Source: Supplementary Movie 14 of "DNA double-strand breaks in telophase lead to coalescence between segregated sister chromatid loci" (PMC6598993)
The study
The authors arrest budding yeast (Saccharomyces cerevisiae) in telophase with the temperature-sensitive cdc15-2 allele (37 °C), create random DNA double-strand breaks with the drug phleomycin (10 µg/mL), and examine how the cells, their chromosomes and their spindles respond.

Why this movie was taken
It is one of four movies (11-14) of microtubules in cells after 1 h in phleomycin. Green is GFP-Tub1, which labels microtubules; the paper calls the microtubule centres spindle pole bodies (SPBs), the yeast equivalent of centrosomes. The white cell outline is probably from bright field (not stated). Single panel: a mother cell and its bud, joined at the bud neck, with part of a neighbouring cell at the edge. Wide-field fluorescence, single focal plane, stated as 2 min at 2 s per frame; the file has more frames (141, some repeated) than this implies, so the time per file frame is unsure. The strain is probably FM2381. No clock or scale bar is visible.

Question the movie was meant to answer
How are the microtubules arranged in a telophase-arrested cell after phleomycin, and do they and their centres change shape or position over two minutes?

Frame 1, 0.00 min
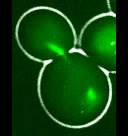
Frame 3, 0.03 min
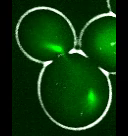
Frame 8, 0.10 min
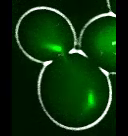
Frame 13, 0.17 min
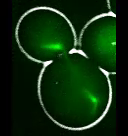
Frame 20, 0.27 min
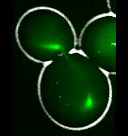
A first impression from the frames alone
Both presumed SPBs sit at the mother-facing end of their bundle, so the bud's half-spindle may be reversed. Seen: for nearly the whole movie the bud's bright bundle has its blunt, bright end at the neck and its diffuse end trailing into the bud. The mother's focus lies toward the far cortex with its arm pointing toward the neck. Established: in a telophase spindle each half-spindle should point at the other, with the SPBs at opposite outer ends. Inference: the mother's array keeps normal polarity while the bud's has turned round, so both poles are displaced in the same direction. This suggests a net mother-directed pull after damage, or rotation of the bud's nucleus once the spindle link was lost. The bud's bundle could instead be astral microtubules gathered together.

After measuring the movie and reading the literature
Bud spindle pole at neck; reversal unproven
In one DNA-damaged yeast cell the bud's microtubule hub sits at the neck with its main bundle trailing into the bud, but a second cell shows a similar look while its spindle still joins the two poles, so a flipped half-spindle is not shown.

The test that would settle this, an SPB marker with a kinetochore or nuclear-envelope marker, cannot be run on these files. What follows concerns one cell, with a second as comparison.

A telophase spindle should have its poles at the outer ends, each half-spindle pointing at the other. The first reader saw the bud's bundle with its blunt end at the neck and suggested that half had turned round.

The geometry is partly confirmed. The edge-sharpness test favours the neck end in 41 of 59 distinct images: 13 of 13 in frames 1-29, but only 2 of 12 (8 reversed) in frames 30-60 while the hub is in the neck, and 26 of 34 later, often slightly. Better evidence is the thin filament crossing the neck in frames 63-130: its line passes a median 0.8 px from the bundle's neck end against 6.8 px from its bud end (28 of 29 images). So a microtubule centre, presumably the SPB, sits at the neck end. The mother's array points toward the neck in 95% of images, with a faint cortical fibre on its far side.

Two parts fail. The mother pole is where a telophase pole belongs. The bud hub crosses into the mother and is back by frame 63, so no net mother-directed pull is seen.

The reversal is undecided. In Movie 13 a bud hub at the neck has a trailing arm brighter than its partner-directed arm in 15 of 15 images of frames 25-58, although the latter joins the mother pole; in frames 61-70 this turns (0 of 5). Polarity looks normal there, so the trailing arm is most simply astral, an inference without a marker. The picture in Movie 14 therefore does not by itself imply a flip. Against my reading, the Movie 14 bundle is about nine times its filament, stout for astral microtubules and beyond the roughly 1-3-fold arm ratio in Movie 13. In Fig. 5c SPB-SPB distance is below centromere-centromere distance at 6 of 10 time points in one cell, as a turned nuclear face could give.

The paper reports much of this: the legend has the pole crossing the neck and being pulled back; the text has astral reinforcement, misaligned nuclear microtubules and SPBs heading centromeres; Fig. 5a-b shows poles at the neck. It does not score polarity, and Fig. 8 draws it normal. Cytoplasmic microtubules contacting the neck in anaphase are known.

I commit to an astral or mixed trailing bundle on a pole drawn to the neck (about 60%), with a true one-sided reversal at about 25%. The cause is untested.

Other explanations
1. The bud's nuclear face really is turned round (half-spindle reversed, bud only). For: hub position, stout bundle, no interpolar microtubules, and Fig. 5c, one cell with both structures marked, where SPB-SPB distance is below centromere-centromere distance at 6 of 10 time points (2.35 vs 3.8 um at 120 s) but above it at 4. Distances alone do not say which pole turned. Against: Movie 13 gives a similar look with the poles joined. About 25%.
2. Net mother-directed pull on both poles. For: the bud hub is at, and briefly past, the neck. Against: the mother pole sits near its far cortex, its normal place, and the bud hub is back in the bud by frame 63. About 5%.
3. Focus, saturation, projection or outline artefact making the neck end look blunt. For: single plane, near saturation, only about 1 px late difference, 8/12 reversed in frames 30-60. Against: the kinked filament locates the hub independently in 28/29 images. About 5%.
The remaining few per cent is left for something not considered.

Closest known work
Nearest: PMC6598993 (source, opened): same movie; reports a pole at and across the neck, pulled back, and SPBs leading centromeres; does not score half-spindle polarity, and its model keeps it normal. Left as new: only the untested idea that the bud's nuclear face alone is turned, plus the measurement that the hub is at the bundle's neck end (one cell).
PMC4887205 (opened at passages): GFP-tubulin imaging in anaphase yeast shows cytoplasmic microtubules often contacting the bud neck; same kind of contact, but mispositioned spindles without DNA damage, and no reversed half-spindle in the passages read.
PMC4086815 (opened at passages): SPB-centromere distances in late anaphase and G1; useful for reading the nuclear side; nothing on reversal after damage in those passages.
PMC3983083 (abstract only): astral microtubules pivot about the spindle pole; different stage and question.
PMC12604858 and PMC11253511 (abstracts only): later work on late-mitosis DSBs (cohesin, Msc1); spindle polarity not mentioned in the text shown.

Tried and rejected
Two first attempts to fit the thin filament failed: in a check the rays fell inside the bundle, in a check the ridge locked onto the white outline; those numbers are not used. A check restricted the search to the mother side of the neck, frames 63-130. Automatic pole picking in Movie 11 sometimes merged the two poles (distance down to 3 px), so its index is not relied on and Movie 11 is a control by eye only. The Movie 13 arm test used fixed angular windows close to a blurred focus. Mean projections gave no usable nuclear outline in Movie 14. No physical scale is given, so distances stay in pixels. The literature search covered only the open subset.

